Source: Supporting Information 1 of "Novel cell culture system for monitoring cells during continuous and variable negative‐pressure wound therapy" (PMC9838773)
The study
The authors combine an inverted microscope, a stage-top incubator, sealed metal chambers and a clinical negative-pressure wound therapy device, so that cultured cells can be imaged without interrupting the pressure treatment.

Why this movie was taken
It shows the scratch assay done in this system. Monolayers of human skin keratinocytes (PSVK-1) in 35-mm dishes were scratched with a 200-µl pipette tip, rinsed and kept in filtered serum-free medium. No fluorescent marker is described; the frames are greyscale light microscopy images. Three panels, side by side: AP (left), ambient pressure; NPc (middle), continuous −120 mmHg; NPi (right), repeated cycles of −120 mmHg for 5 min and −25 mmHg for 2 min. Each is a representative example from its group. Images were taken every 30 min for 24 h from scratching; no clock is printed, and some movie frames are repeats. Scale bar 500 µm.

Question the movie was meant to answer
How does the cell-free scratch area change over time under each of the three pressure conditions, and do the conditions differ?

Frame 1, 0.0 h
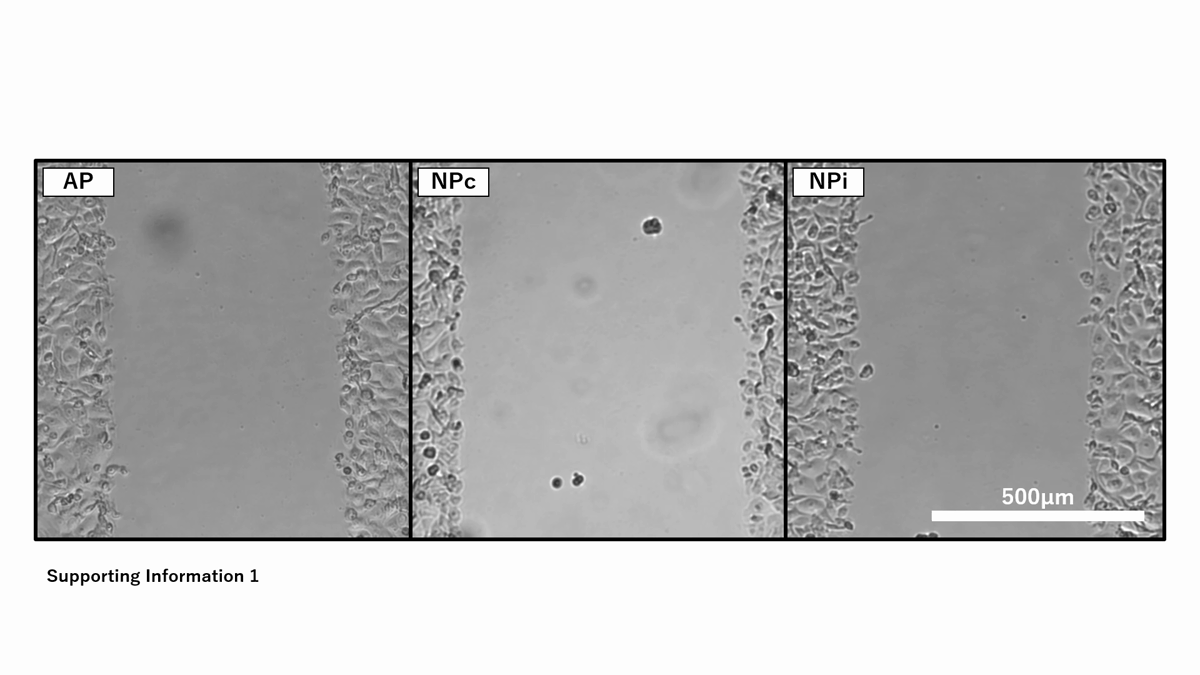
These human skin keratinocytes form an epithelial sheet, held to each other by cadherin junctions and desmosomes and to the dish by integrins. In other keratinocyte cultures, scratching removes neighbours and breaks cells along the cut, and the loss of contact, calcium waves, released ATP and EGF-receptor signalling turn edge cells into migrants. Rac- and Arp2/3-driven actin pushes out lamellipodia, new adhesions give grip, and junctions pull follower cells along. With serum withheld, closure should depend mainly on migration, though division is not excluded. The experiment asks whether continuous or cycling suction alters that programme, perhaps through mechanical stress or dissolved gas; the movie alone cannot separate these.

At time zero the sheets are freshly wounded and have not begun to advance. Both margins are nearly straight in all three dishes, and many edge cells are small and rounded with no broad lamellipodia, as expected of cells just sheared or partly detached. Behind them, cells remain spread and packed. The round, dark bodies in the NPc gap are probably dislodged cells that survived rinsing. The NPc gap is also wider, roughly 650 µm against about 520–530 µm in AP and NPi, so closure must be judged relative to each starting width.

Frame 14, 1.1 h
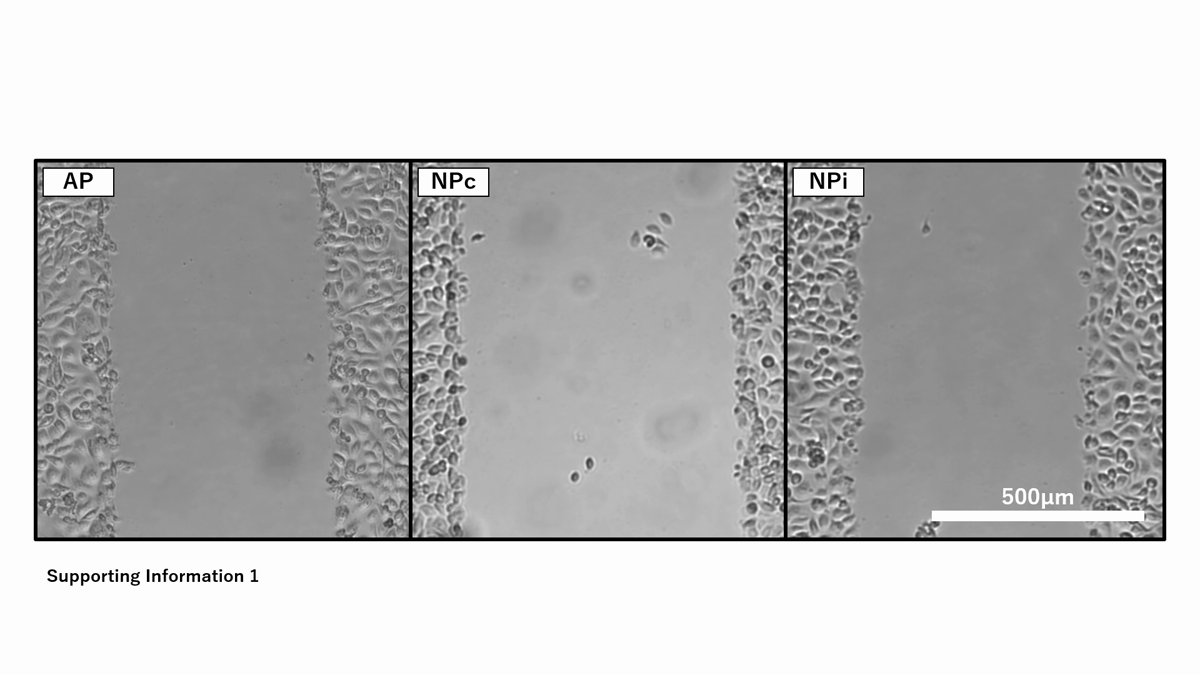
The clearest response is in the NPc gap, where the dislodged keratinocytes prove to be alive and able to grip the dish. The compact clump still held together at 0.7 h, then separated into several tapered cells around a rounder core, and the pair lower in the gap is now oval to pointed. Integrin adhesion and actin-driven spreading probably flattened these cells as their contacts loosened. Their identity supports the earlier guess that they were survivors, but some reached their positions by drifting, so they are not migrants from the margin and should not count as closure.

The sheets have already begun to creep. The gaps have narrowed by roughly 35 µm in AP, 30 µm in NPc and 15–20 µm in NPi, so edge cells need no long lag before moving, although no broad lamellipodia are resolved. In AP most of this comes from one margin, with the other shifting only slightly. Cells look more rounded and sharply outlined in NPc and NPi than in AP, possibly through contraction, though focus changes could produce this. No pressure effect on closure is yet evident.

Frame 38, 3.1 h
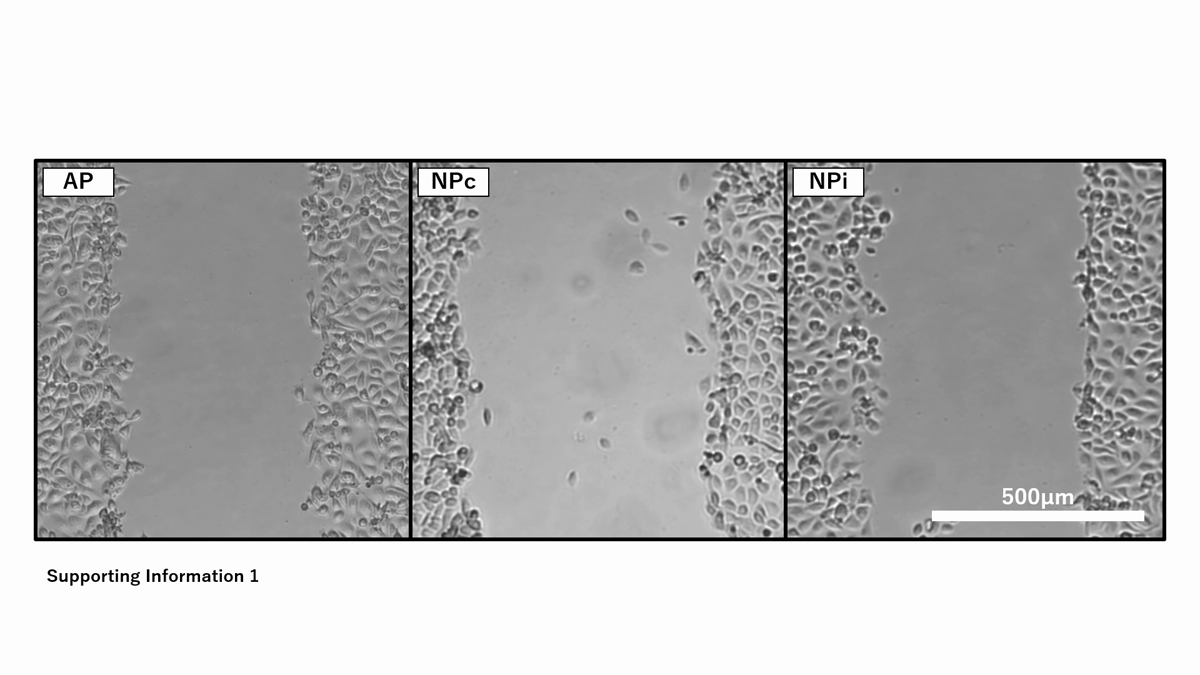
The keratinocyte sheets keep migrating at a pace close to that of the first hour, with NPc now the fastest: the whole gap narrows by about 30 µm/h in AP, 43 µm/h in NPc and 22 µm/h in NPi. In NPc nearly all of this comes from one side. That margin moves in by about 70 µm (roughly 35 µm/h) as the cells behind it flatten into larger polygons, while the opposite margin stays crowded with rounded cells and barely shifts. Spreading, with follower cells probably pulled by junctions, likely drives that advance. The flattening also argues against suction holding the whole sheet contracted. NPi advances mainly from one side too, in rounded clusters that make its edge uneven, whereas in AP both margins move, one about twice as far as the other.

Some NPc edge cells outrun their neighbours: a pair bulges ahead and then separates, and a single cell on the slow side leaves and elongates. The survivors keep dispersing and tapering, so they are probably crawling.

The gaps are now roughly 440 µm (AP), 550 µm (NPc) and 480 µm (NPi), about 10–15% narrower than at 1.1 h in each dish. Uneven margins make these differences too small to assign to pressure.

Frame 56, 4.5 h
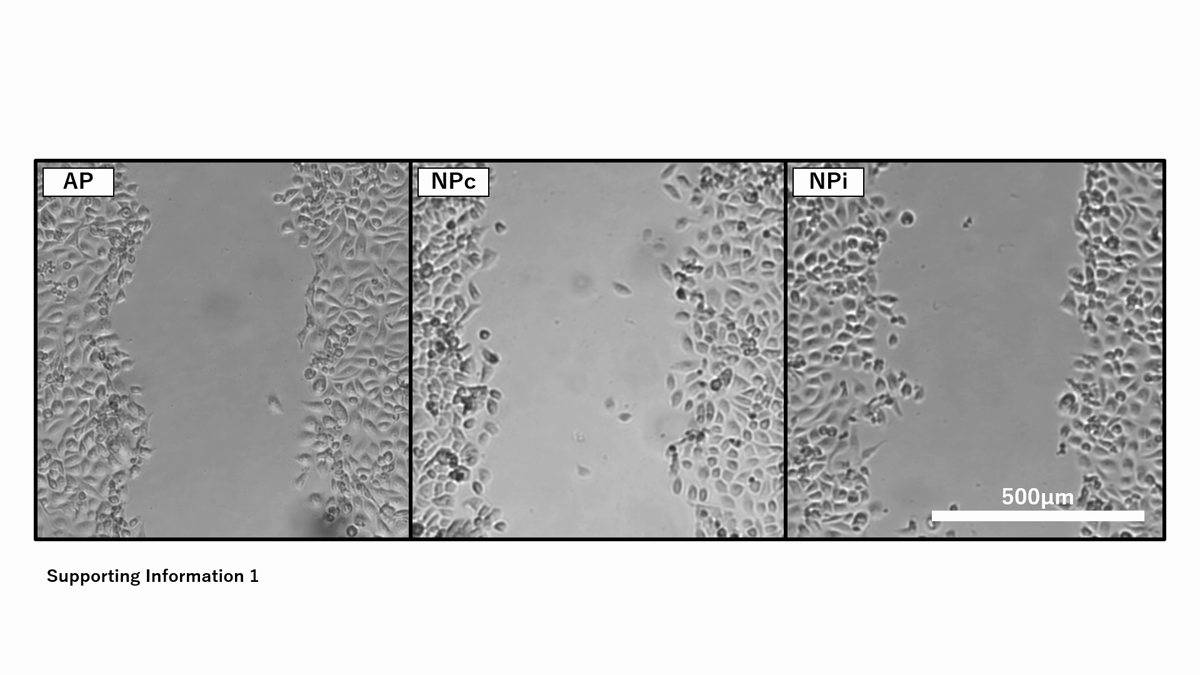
The sheets keep migrating, and the NPc wound now closes from both sides. Its formerly slow margin has advanced by about 50 µm as crowded edge cells flatten and point wedge-shaped fronts into the gap. Dark clusters of rounded cells remain behind, probably poorly attached or piled on the sheet. The opposite NPc edge also advances but loosens into separate, tapered cells, suggesting that traction is outpacing junctional cohesion there. The one-sided advance noted earlier was therefore temporary.

The margin has largely caught up with the cell that left it earlier. Survivors move in different directions, favouring crawling over shared drift. In AP, one edge cell pulls about 60 µm further out, while NPi advances unevenly as clustered cells form short projections.

The gaps are roughly 385 µm (AP), 435 µm (NPc) and 425 µm (NPi), or about 28%, 33% and 21% closed. NPi trails a little, but ragged edges and single fields make this only a hint of a pressure effect.

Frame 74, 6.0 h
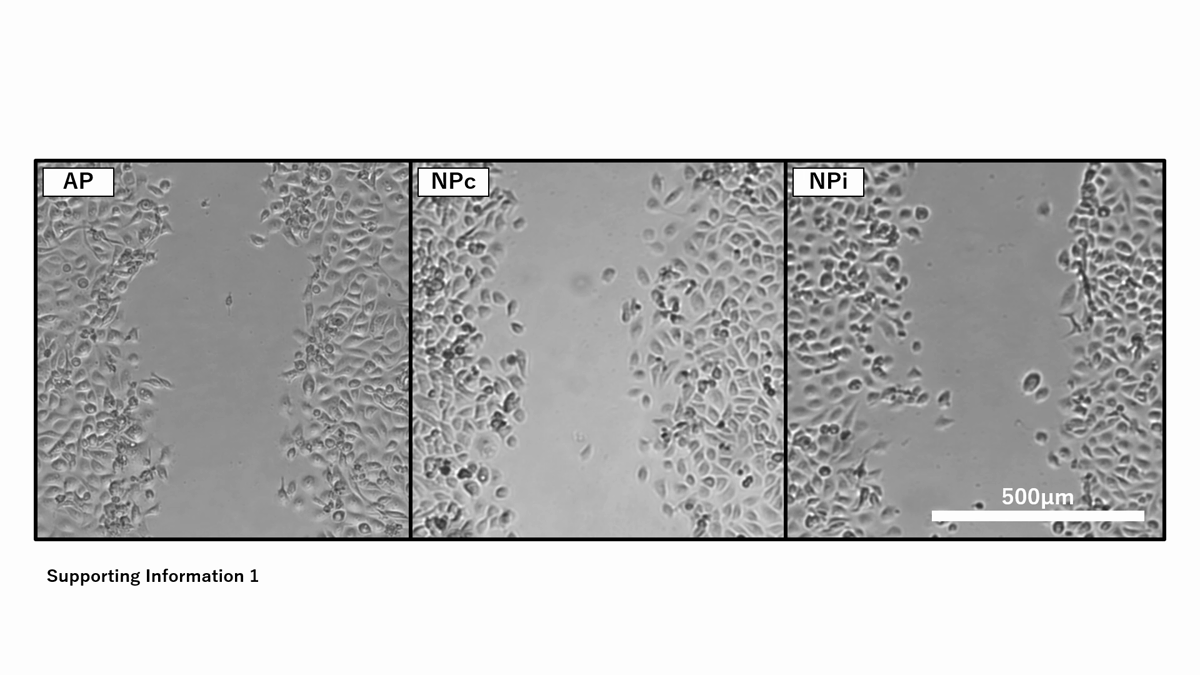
The keratinocyte sheets are still migrating, but their margins are loosening into leaders and small groups, as if crawling forces at the edge are straining cell–cell junctions. Both NPc margins advance by about 40–50 µm, with flattened cells behind them. The survivors keep crawling as well: two that can be followed in the gap each travel about 45–50 µm, roughly 30 µm/h, the same pace as the margins. Such cells could make the sheet appear to close faster once they merge with it.

In AP, tapered cells spread out along the lower edges and a lobe pushes in above, while a stretch between them lags. The AP cell that had pulled ahead at 4.5 h did not keep leading: it drew back as the margin reached it. Two small bodies newly seen in the gap, one spindle-shaped, probably settled from the medium. In NPi, a large, tall, rounded edge cell leaves with a smaller partner and separates by roughly 80 µm, and a cell chain projects from the opposite side.

Gaps are roughly 325 µm (AP), 340 µm (NPc) and 380 µm (NPi), or about 38%, 48% and 30% closed. NPi's lag persists, but ragged single fields cannot establish a pressure effect.

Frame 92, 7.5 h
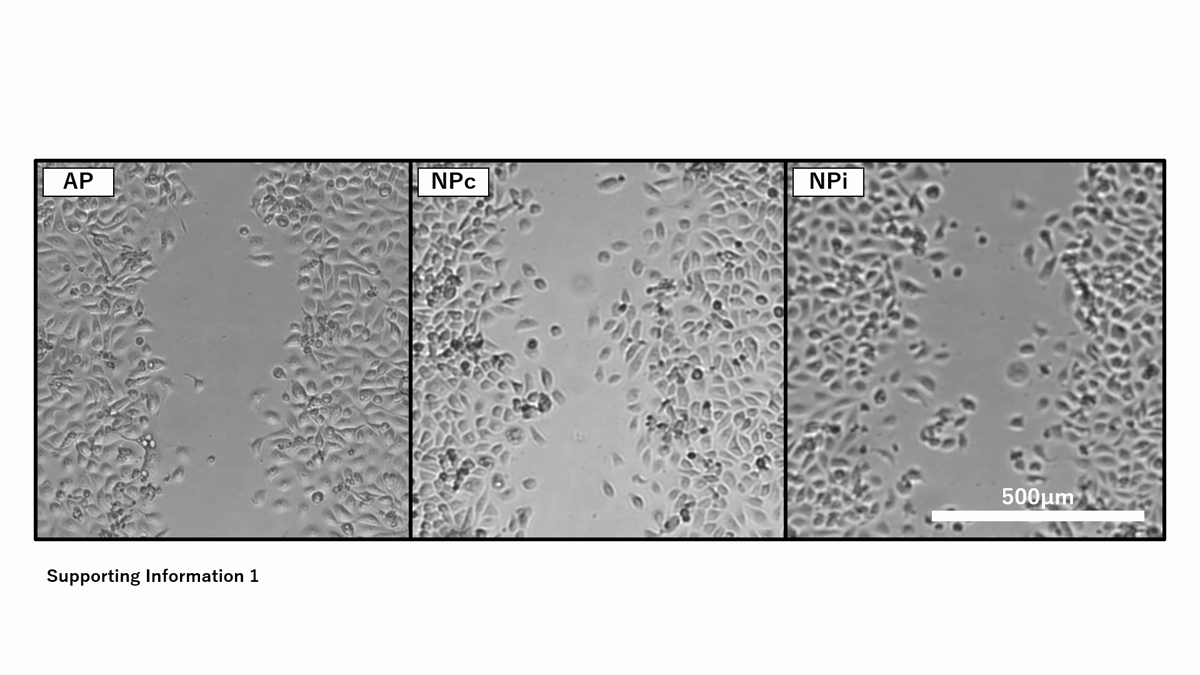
The keratinocytes keep migrating, and in all three dishes the fronts are shedding loose cells and small groups, fewest in AP. In NPc, leaders from both margins come within about 100 µm of each other at the narrowest place. A dark, rounded cluster travels about 70 µm with its margin, so the earlier suggestion that such clusters stay behind as poorly attached cells does not hold for this one. The lower survivor appears to crawl to the opposite margin, and leaders surround the upper one, so survivors now inflate apparent closure.

In NPi, the projecting chain becomes a compact island of several cells beyond its margin. Junctions probably hold within the group while its link to the sheet weakens. The large leader opposite parts from its partner and loses its tall, dark outline by 7.0–7.5 h, so it is probably spreading, though blur limits this. AP closes more slowly, but tapered cells separate from both of its lower margins from about 6.5 h, so edge traction is exceeding junctional pull there too. Its spindle-shaped body has gone, suggesting loose attachment.

Gaps are roughly 275 µm (AP), 240 µm (NPc) and 275 µm (NPi), or about 48%, 63% and 49% closed. NPi's lag has disappeared, weakening the hint that cycling slows migration.

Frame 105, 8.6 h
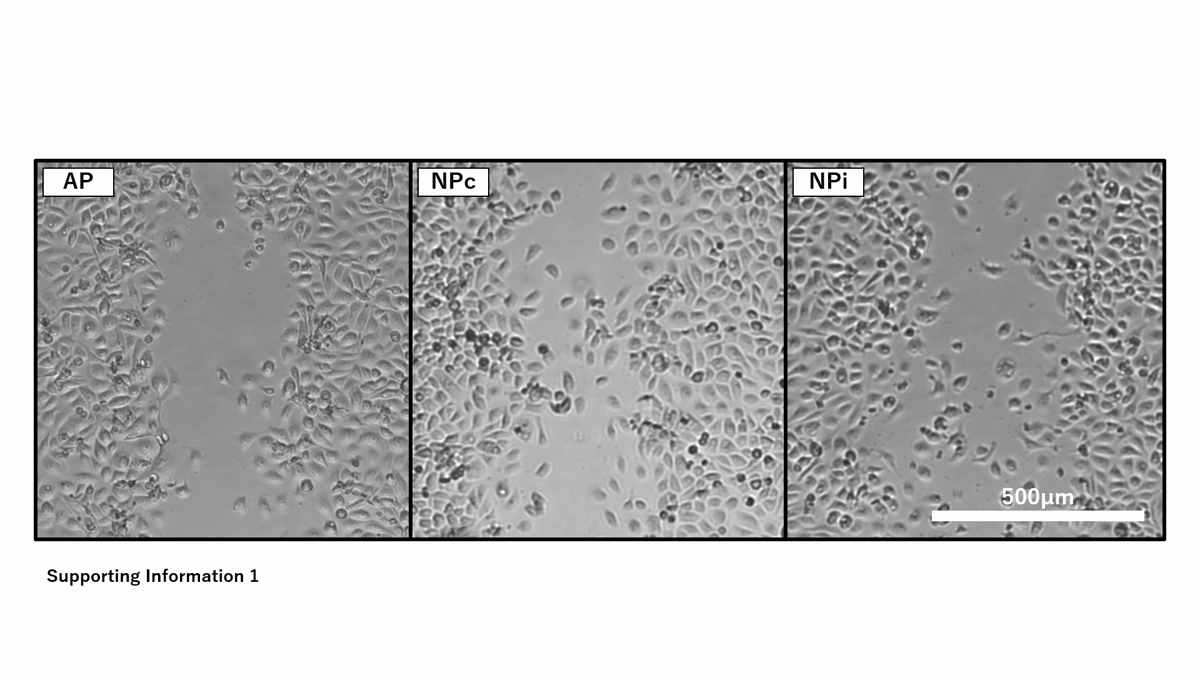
The migrating keratinocytes keep loosening at the front in all three dishes. Low on one AP margin, the leaders that had already separated move about another 50 µm into the gap, so edge traction probably still exceeds junctional pull there. AP's upper lobe also nears the opposite edge, while the middle lags.

In NPc, both fronts advance by a similar 30–40 µm. On one side a leader group crawls inward with flattened polygonal cells filling in behind; on the other, the margin moves in with its dark cluster and crescent-shaped cell. Some opposing cells are only about 50 µm apart, without forming a continuous bridge.

In NPi, the island opens into tapered, spread cells, suggesting stronger adhesion to the dish. With focus restored, the large leader is no longer the tall, bright-rimmed body it was: it lies as a thin, pale, roughly round disc full of vesicles, so it has flattened without becoming polarised. The vesicles may be vacuoles or engulfed material; the movie cannot tell. A long, thin process is also resolved at that margin.

Gaps are roughly 245 µm (AP), 180 µm (NPc) and 220 µm (NPi), or about 55%, 72% and 58% closed. NPc leads, but survivors and loose cells inflate this.

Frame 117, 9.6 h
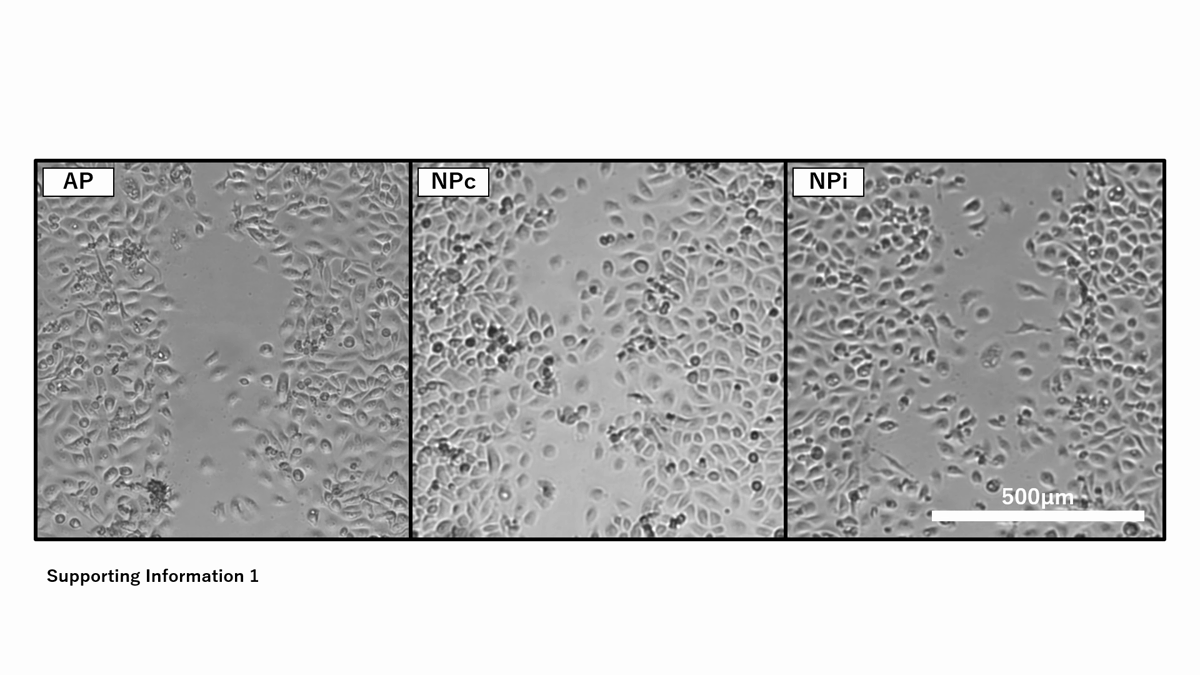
In NPc, the two keratinocyte fronts are beginning to meet through loose leaders. A scattered bridge of spread cells forms across mid-wound, leaving open pockets above and below. The dark crescent-shaped cell moves roughly 25 µm inward as its cluster separates from the chain behind, so junctional cohesion still seems weak. Nearby, an oval edge cell rounds up and then appears as two small, touching round cells. This is probably mitosis, though a neighbour may have moved alongside; division may therefore add some cells despite serum withdrawal.

In NPi, the cell with the long, thin process leaves its margin as a shorter, tapered migrant, consistent with rear retraction. The large vesicle-filled leader, now thin and flat, shifts about 45 µm, so it still crawls despite lacking a tapered shape, while island cells spread across the lower wound.

AP's upper lobe has nearly bridged the gap, while the middle still lags.

Gaps are roughly 215 µm (AP), 130 µm (NPc) and 185 µm (NPi), or about 59%, 80% and 65% closed, but scattered cells make these widths increasingly uncertain.

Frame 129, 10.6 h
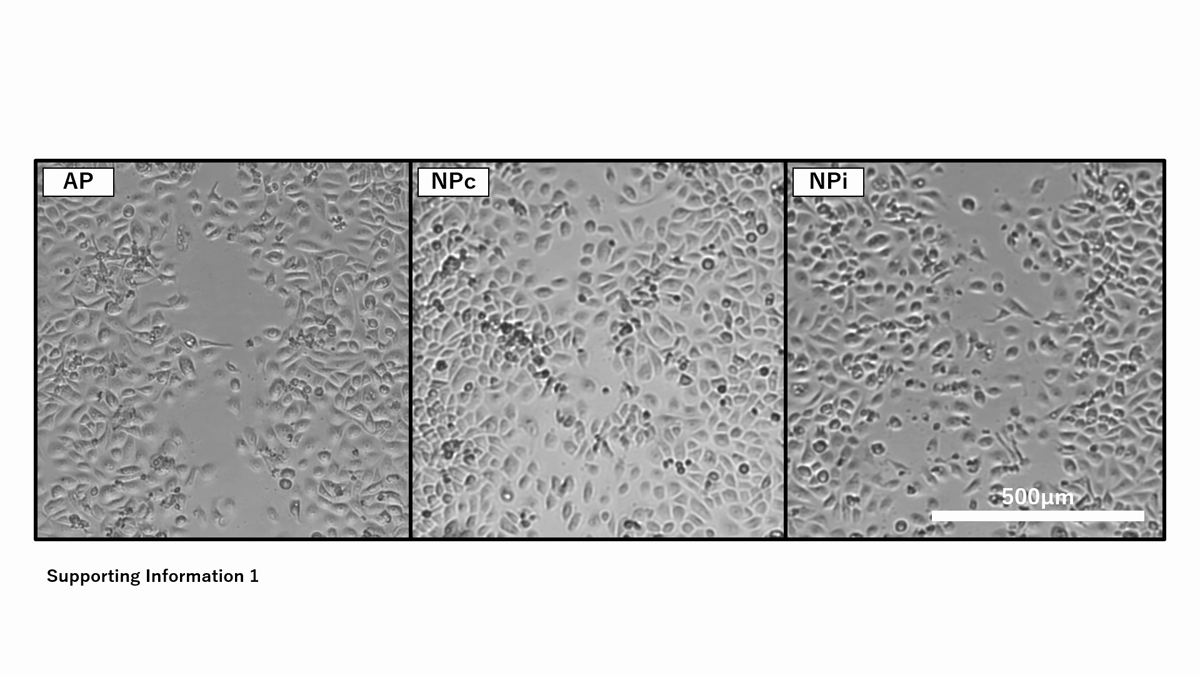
The keratinocyte fronts are moving from advance to joining, and the wounds are breaking into separate pockets. In NPc, cells from both sides mingle in the upper wound, while spread cells populate the lower pocket and leave the largest bare area near mid-wound. The dark clusters on one margin line up again as an almost unbroken diagonal chain, so the separation noted at 9.6 h was temporary and was weak evidence for failing junctions. Whether opposing cells have built new cadherin contacts cannot be seen.

In AP, cells from the upper lobe now almost span the wound, leaving at most a cell-wide slit. Below, a leader about 100 µm long reaches almost to the opposite margin, probably under strong front-to-rear traction, leaving a broad bare pocket between these crossings.

NPi closes more diffusely: elongated migrants cross the wound, and other cells close in around the flat, vesicle-filled leader.

Gaps average roughly 155 µm (AP), 85 µm (NPc) and 140 µm (NPi), or about 71%, 87% and 74% closed. Bare area is now a better measure than width.

